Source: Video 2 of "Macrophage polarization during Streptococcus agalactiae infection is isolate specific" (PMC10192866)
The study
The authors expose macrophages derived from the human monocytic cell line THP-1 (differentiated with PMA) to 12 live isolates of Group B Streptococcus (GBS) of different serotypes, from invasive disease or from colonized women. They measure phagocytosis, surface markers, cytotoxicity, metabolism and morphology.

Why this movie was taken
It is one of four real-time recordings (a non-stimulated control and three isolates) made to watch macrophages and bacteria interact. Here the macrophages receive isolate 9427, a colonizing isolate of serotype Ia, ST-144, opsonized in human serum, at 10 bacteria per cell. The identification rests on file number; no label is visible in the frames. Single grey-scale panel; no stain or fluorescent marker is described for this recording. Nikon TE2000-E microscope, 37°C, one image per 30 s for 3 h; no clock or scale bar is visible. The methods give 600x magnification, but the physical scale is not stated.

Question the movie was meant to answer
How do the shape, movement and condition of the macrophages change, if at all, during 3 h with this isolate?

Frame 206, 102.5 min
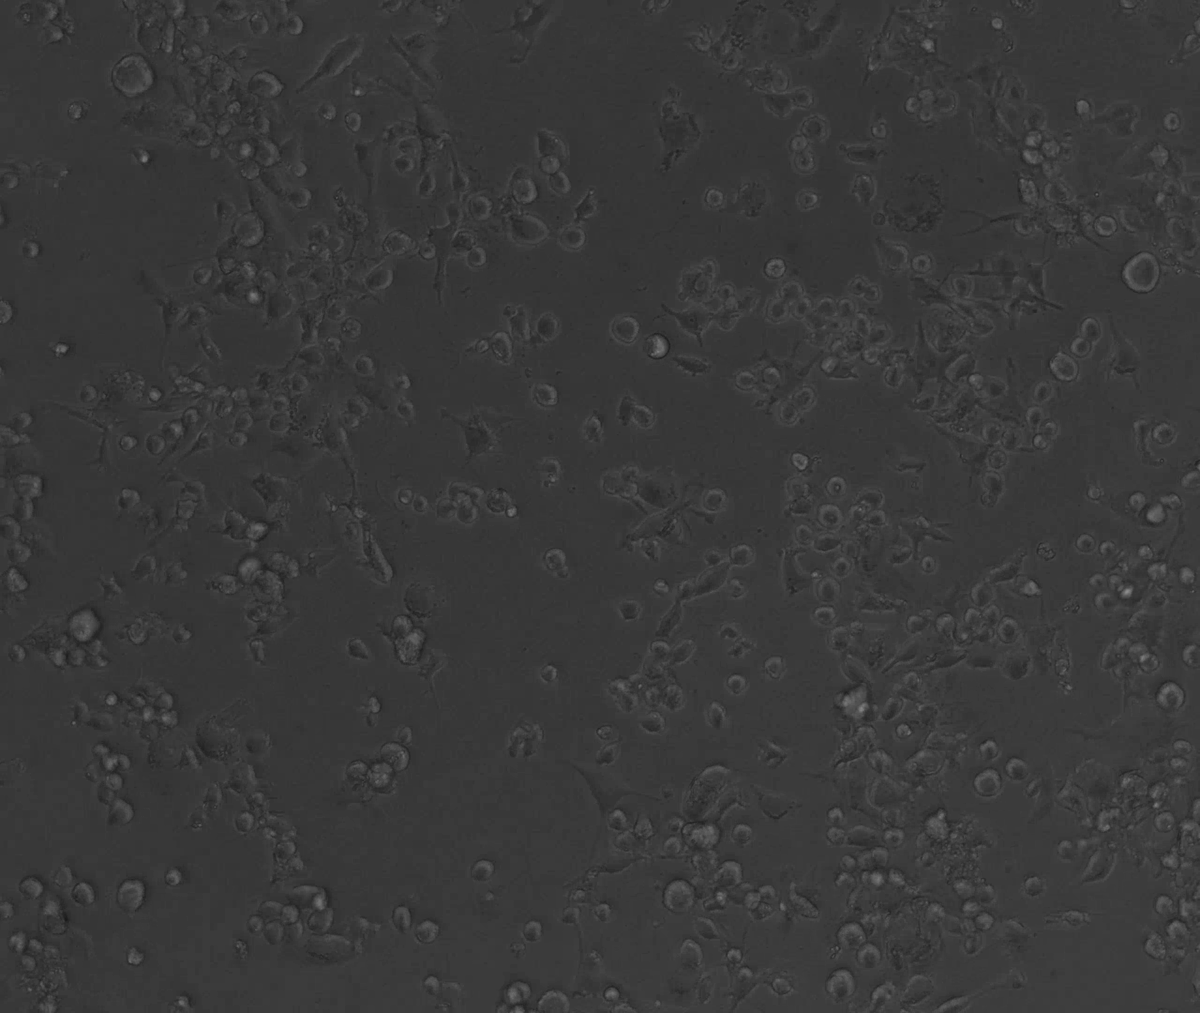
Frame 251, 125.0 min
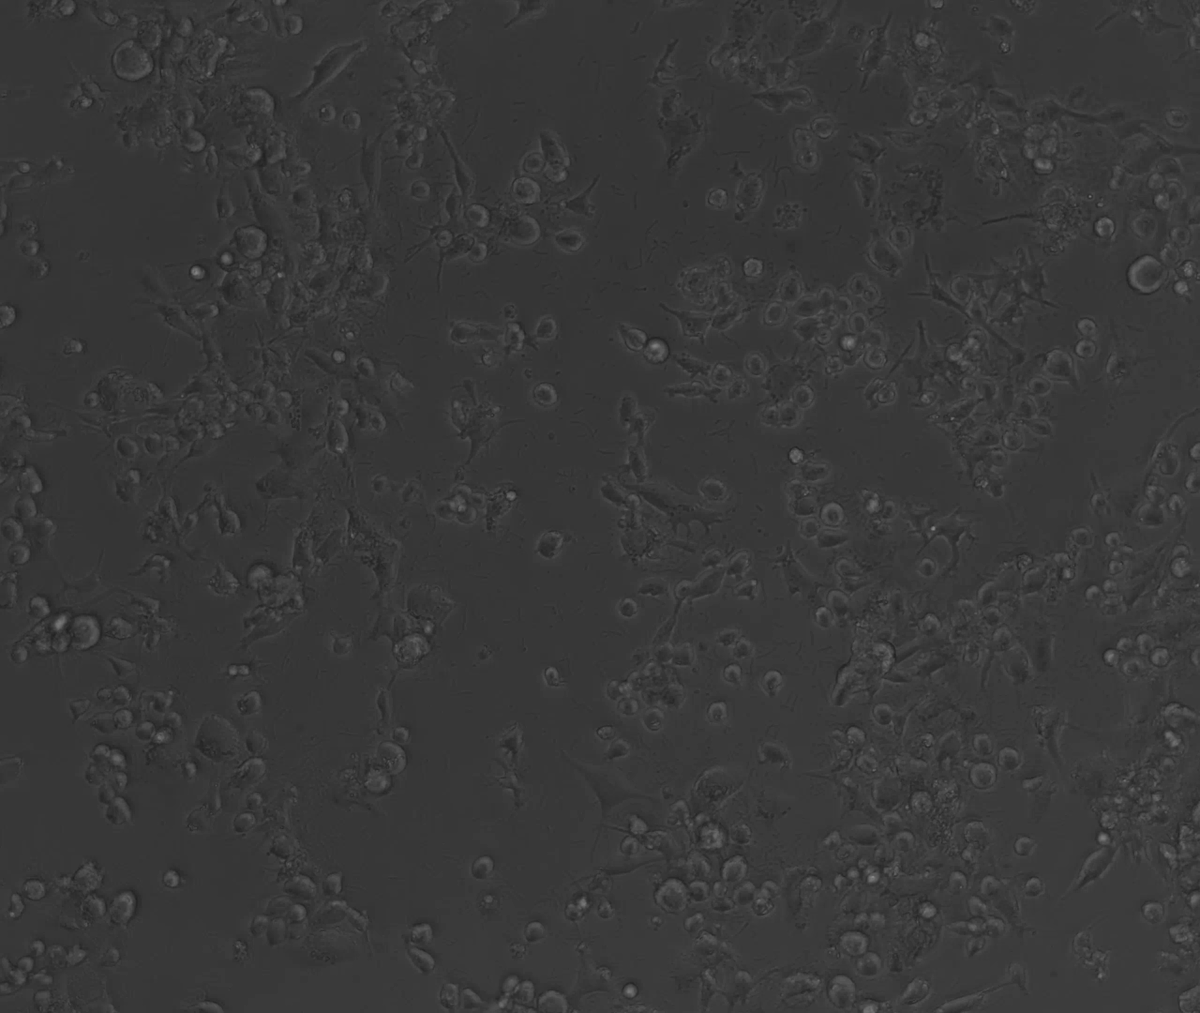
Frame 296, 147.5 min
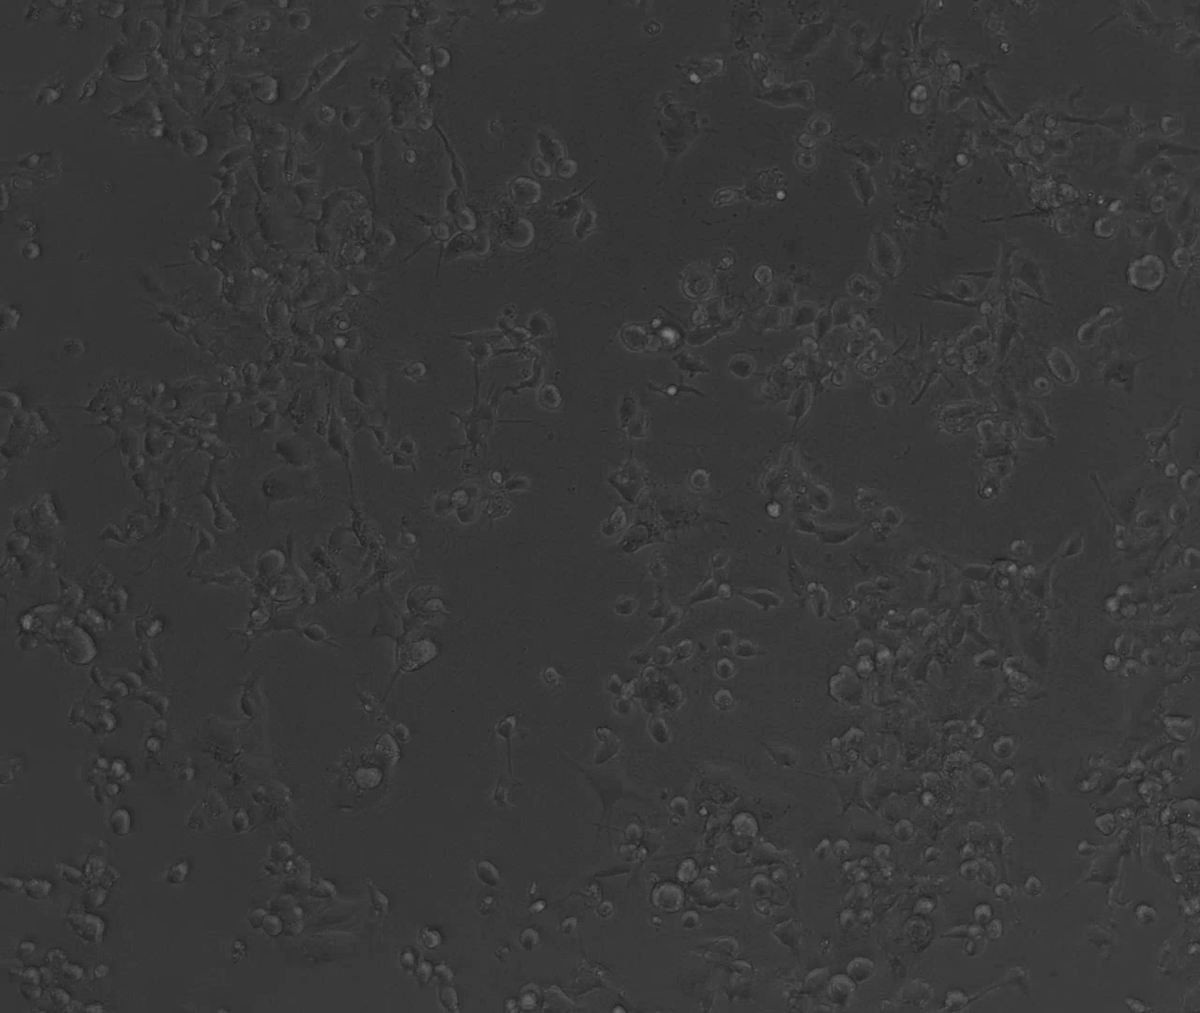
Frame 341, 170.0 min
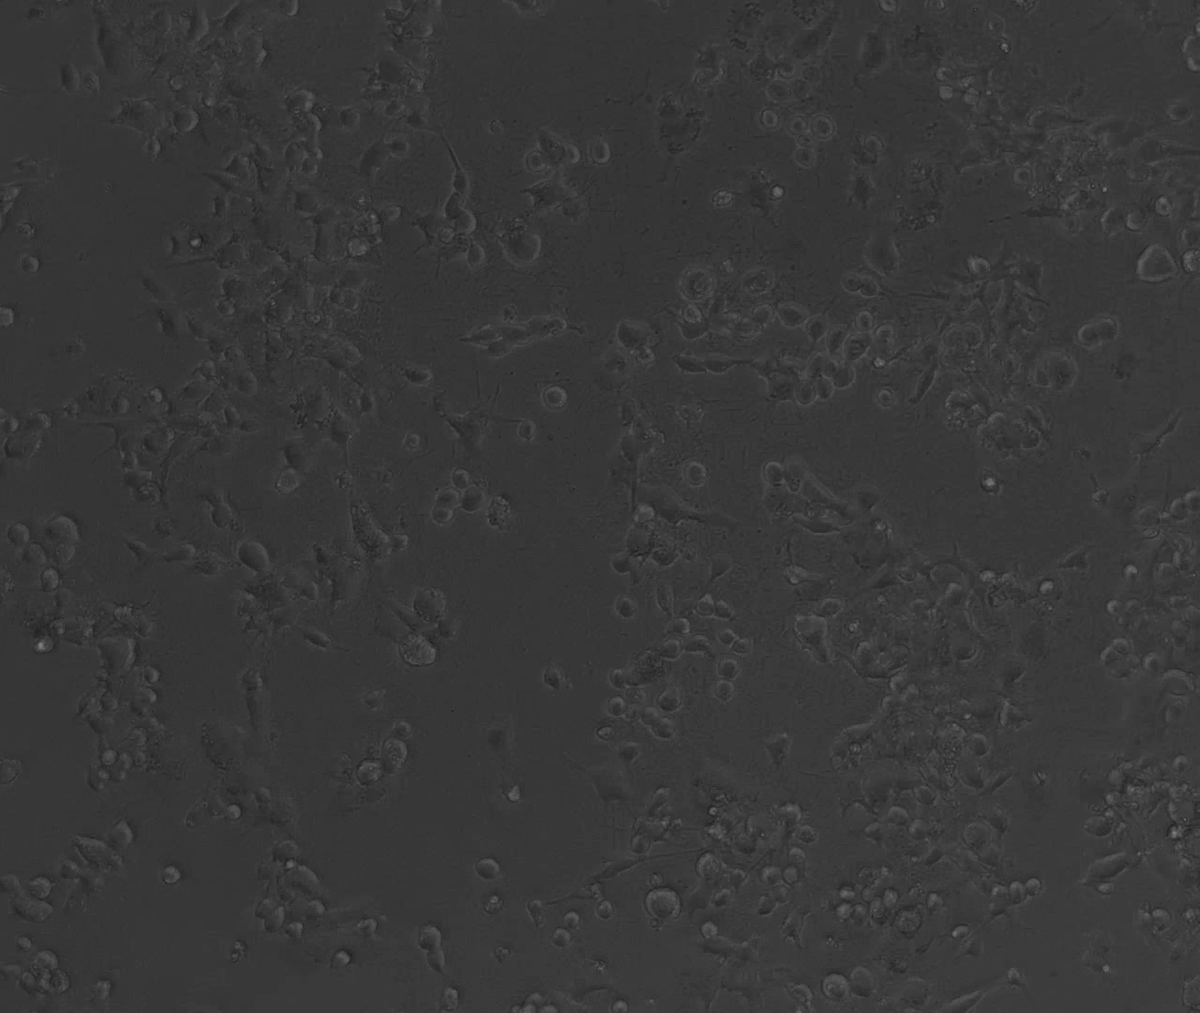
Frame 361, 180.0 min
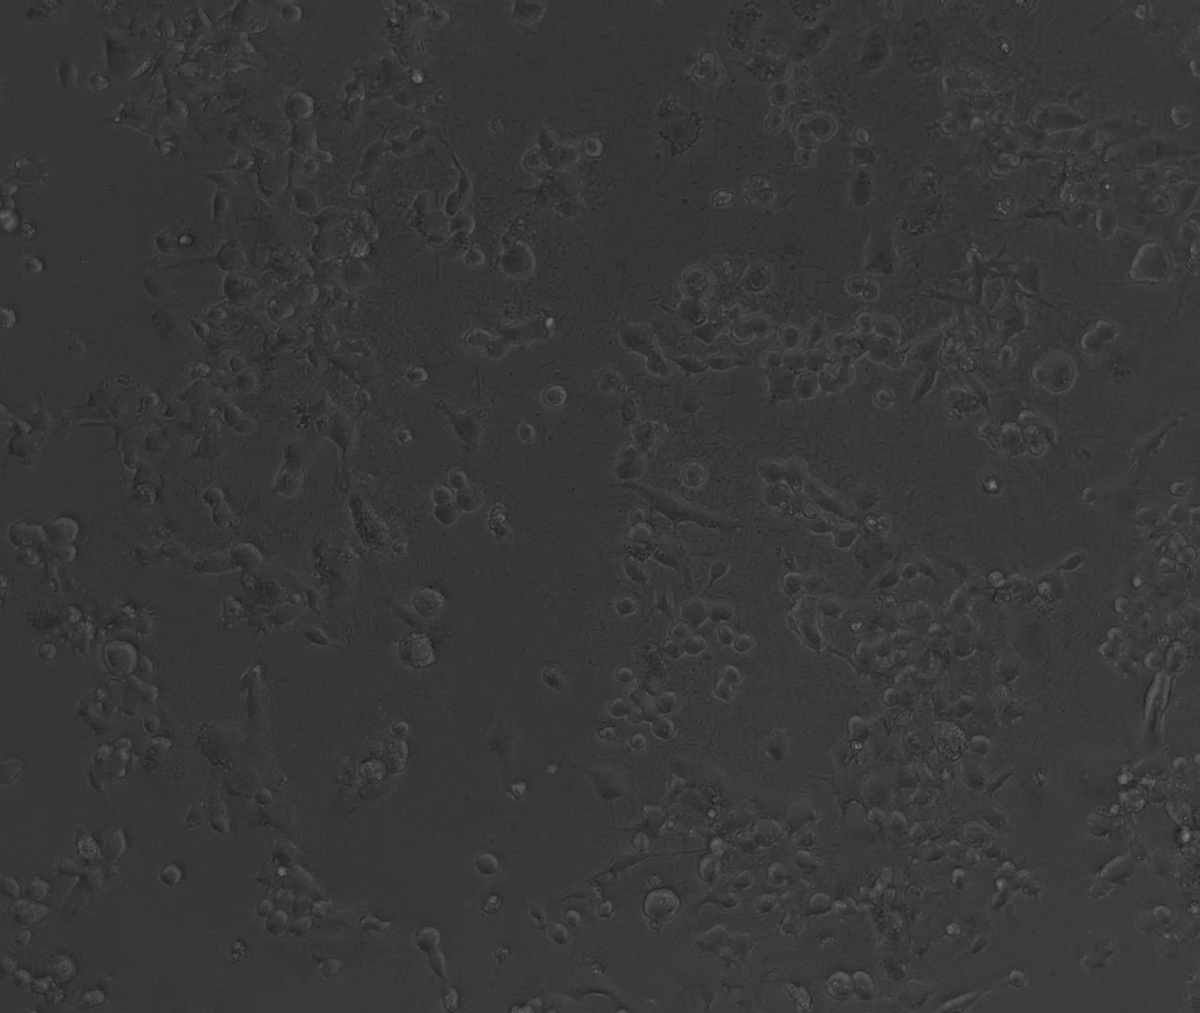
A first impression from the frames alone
Fine threads, probably GBS chains, multiply outside opsonin-exposed macrophages during the last third of the recording. Seen: fine curved threads are scattered in the open ground by 125 min and grow denser to 180 min. Earlier notes put the rise at about double over the field from 100 min and about triple in the upper clearing between 145 and 170 min. The unstimulated recording shows no such rise, and the other two isolate recordings show a similar one. Established: streptococci divide in chains, and antibody or complement on them should promote uptake. Inference: extracellular growth outpaces capture in this 3 h assay, so late macrophage changes may respond to a rising bacterial load rather than to the initial 10 per cell. That matters for comparing isolates.

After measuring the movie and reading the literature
Bacterial chains build up outside the macrophages
In all three infection films opened, thread-like chains that are probably the added streptococci become more plentiful in the fluid between macrophages over three hours, while the one uninfected film shows almost none; whether they grew there or settled there was not tested.

The question is whether streptococci multiply in the open ground between macrophages during this 3 h recording. The deciding tests (colony counts, killed bacteria, a chain seen to lengthen) are not available in the files, and following single chains showed no clear elongation.

What is seen: threads appear and end more abundant in 3 of 3 infected movies and 0 of 1 uninfected movie. The movies are heavily compressed, but frame 251 (125 min) is refreshed in all four. In that still Video 2 shows thin curved threads lying free between cells; the unstimulated dish shows essentially none. At time zero the same clearing is empty. Most threads shift or vanish within 30 s, as loose chains would. That they are group B streptococci is a strong inference.

The late rise in Video 2 is present but fragile. Fixed cell-poor tiles go from 23 at 60 min to 59 at 125 min and 99 at 180 min, against 1-6 in the control. Yet the increase after 125 min disappears at a strict threshold, dips midway, and is preceded by a flat stretch in another tile choice. The reported tripling in the upper clearing came out near 1.8-fold.

The other infected movies agree in direction only. Video 3 (Ib) becomes carpeted with chains, but it also brightens by about 30%; roughly corrected, it ends about 3-7 times above Video 2. Video 4 (III) rises mainly across jumps that look like refocusing.

Growth remains the best explanation, about 70% for the set and 60% for Video 2. Video 3 changes little between 60 and 90 min and then climbs, while a nearby macrophage stays sharp. Settling is the main rival: mass balance, once corrected for brightness, is suggestive for Video 3 and indecisive for Video 2. That growth outpaces capture, or that late macrophage changes respond to it, is untested.

The paper partly has it. Medium was antibiotic-free, and one Discussion sentence says more cytotoxic isolates multiplied faster in co-culture, without data. Other groups keep antibiotics on after 1 h to stop extracellular growth or use inactivated bacteria. The phenomenon is ordinary. What is left is a practical caution: free load probably changes during the assay and may differ between isolates. The lowest-uptake isolate has the most threads, but the highest-uptake isolate does not have the fewest, so no rule follows from one movie each.

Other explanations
1. Settling of inoculated bacteria and chains as the main cause (about 20% overall, about 30% for Video 2). For: clearings are empty at frame 1 although bacteria were added; small cocci settle slowly; no killed control; Video 2's amount is close to the inoculum. Against: late acceleration in Video 3.

2. Focus or brightness change. Under 5% as sole cause of threads existing; a large contributor to size in Video 4 (refocusing) and to Video 3 (brightening by about 30%). In Video 2 sharpness falls after about frame 262 while the 0.45 count ends higher, so focus is a poor fit there.

3. Compression artefact. Under 5% for existence, since threads are clearest in refreshed frame 251 and absent from the same frame of the control; considerable for Video 2's late fold, which vanishes at the strict threshold.

4. Macrophage-derived fibres or debris (about 5%). For: infected cells put out long processes. Against: most threads are detached and drift singly.

5. Bacteria released by ruptured macrophages: possible contributor, not separable here.

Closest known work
Nearest: PMC10192866 (source, opened): one sentence states multiplication in co-culture. Same: bacteria multiply during this assay. Left as new: only that free chains are visible outside the cells and when they become visible.
PMC8091095 (passages opened): THP-1 at MOI 10 for 1 h, then antibiotics kept on to inhibit extracellular GBS; the field already guards against this.
PMC3617175 (passages opened): serotype Ia GBS in THP-1; no intracellular multiplication, extracellular bacteria imaged and killed with antibiotics; no extracellular time course.
PMC6007880 (passages opened): 3 h THP-1 uptake of 35 isolates, heat-inactivated and unopsonized, so growth excluded.
PMC4959517 (passages opened): group A streptococcal chains lengthening inside U937 macrophages with gentamicin outside; different species and compartment.
PMC6815039 (search opening only): live imaging of THP-1 with corynebacteria.
Sendi et al. 2009: known only through the source's citation.

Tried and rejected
Whole-frame sharpness as a thread measure: dominated by cells, focus and codec. Cell mask: left only 3-31% of infected frames clear, hence flattest and fixed tiles. Automatic flattest tiles: Video 2 flat from frame 121 to 251, fitted doubling 469 min, then 45 min after 252; fixed tiles disagree for the earlier period. Raw Video 3 to Video 2 ratio of 12 and the raw mass balance: withdrawn because Video 3 brightens. The idea that thread density follows low uptake: not kept, as Video 4 does not fit. Chain elongation by eye: not resolved. Tripling in the upper clearing: not reproduced. Bright-ridge polarity check: uninformative.

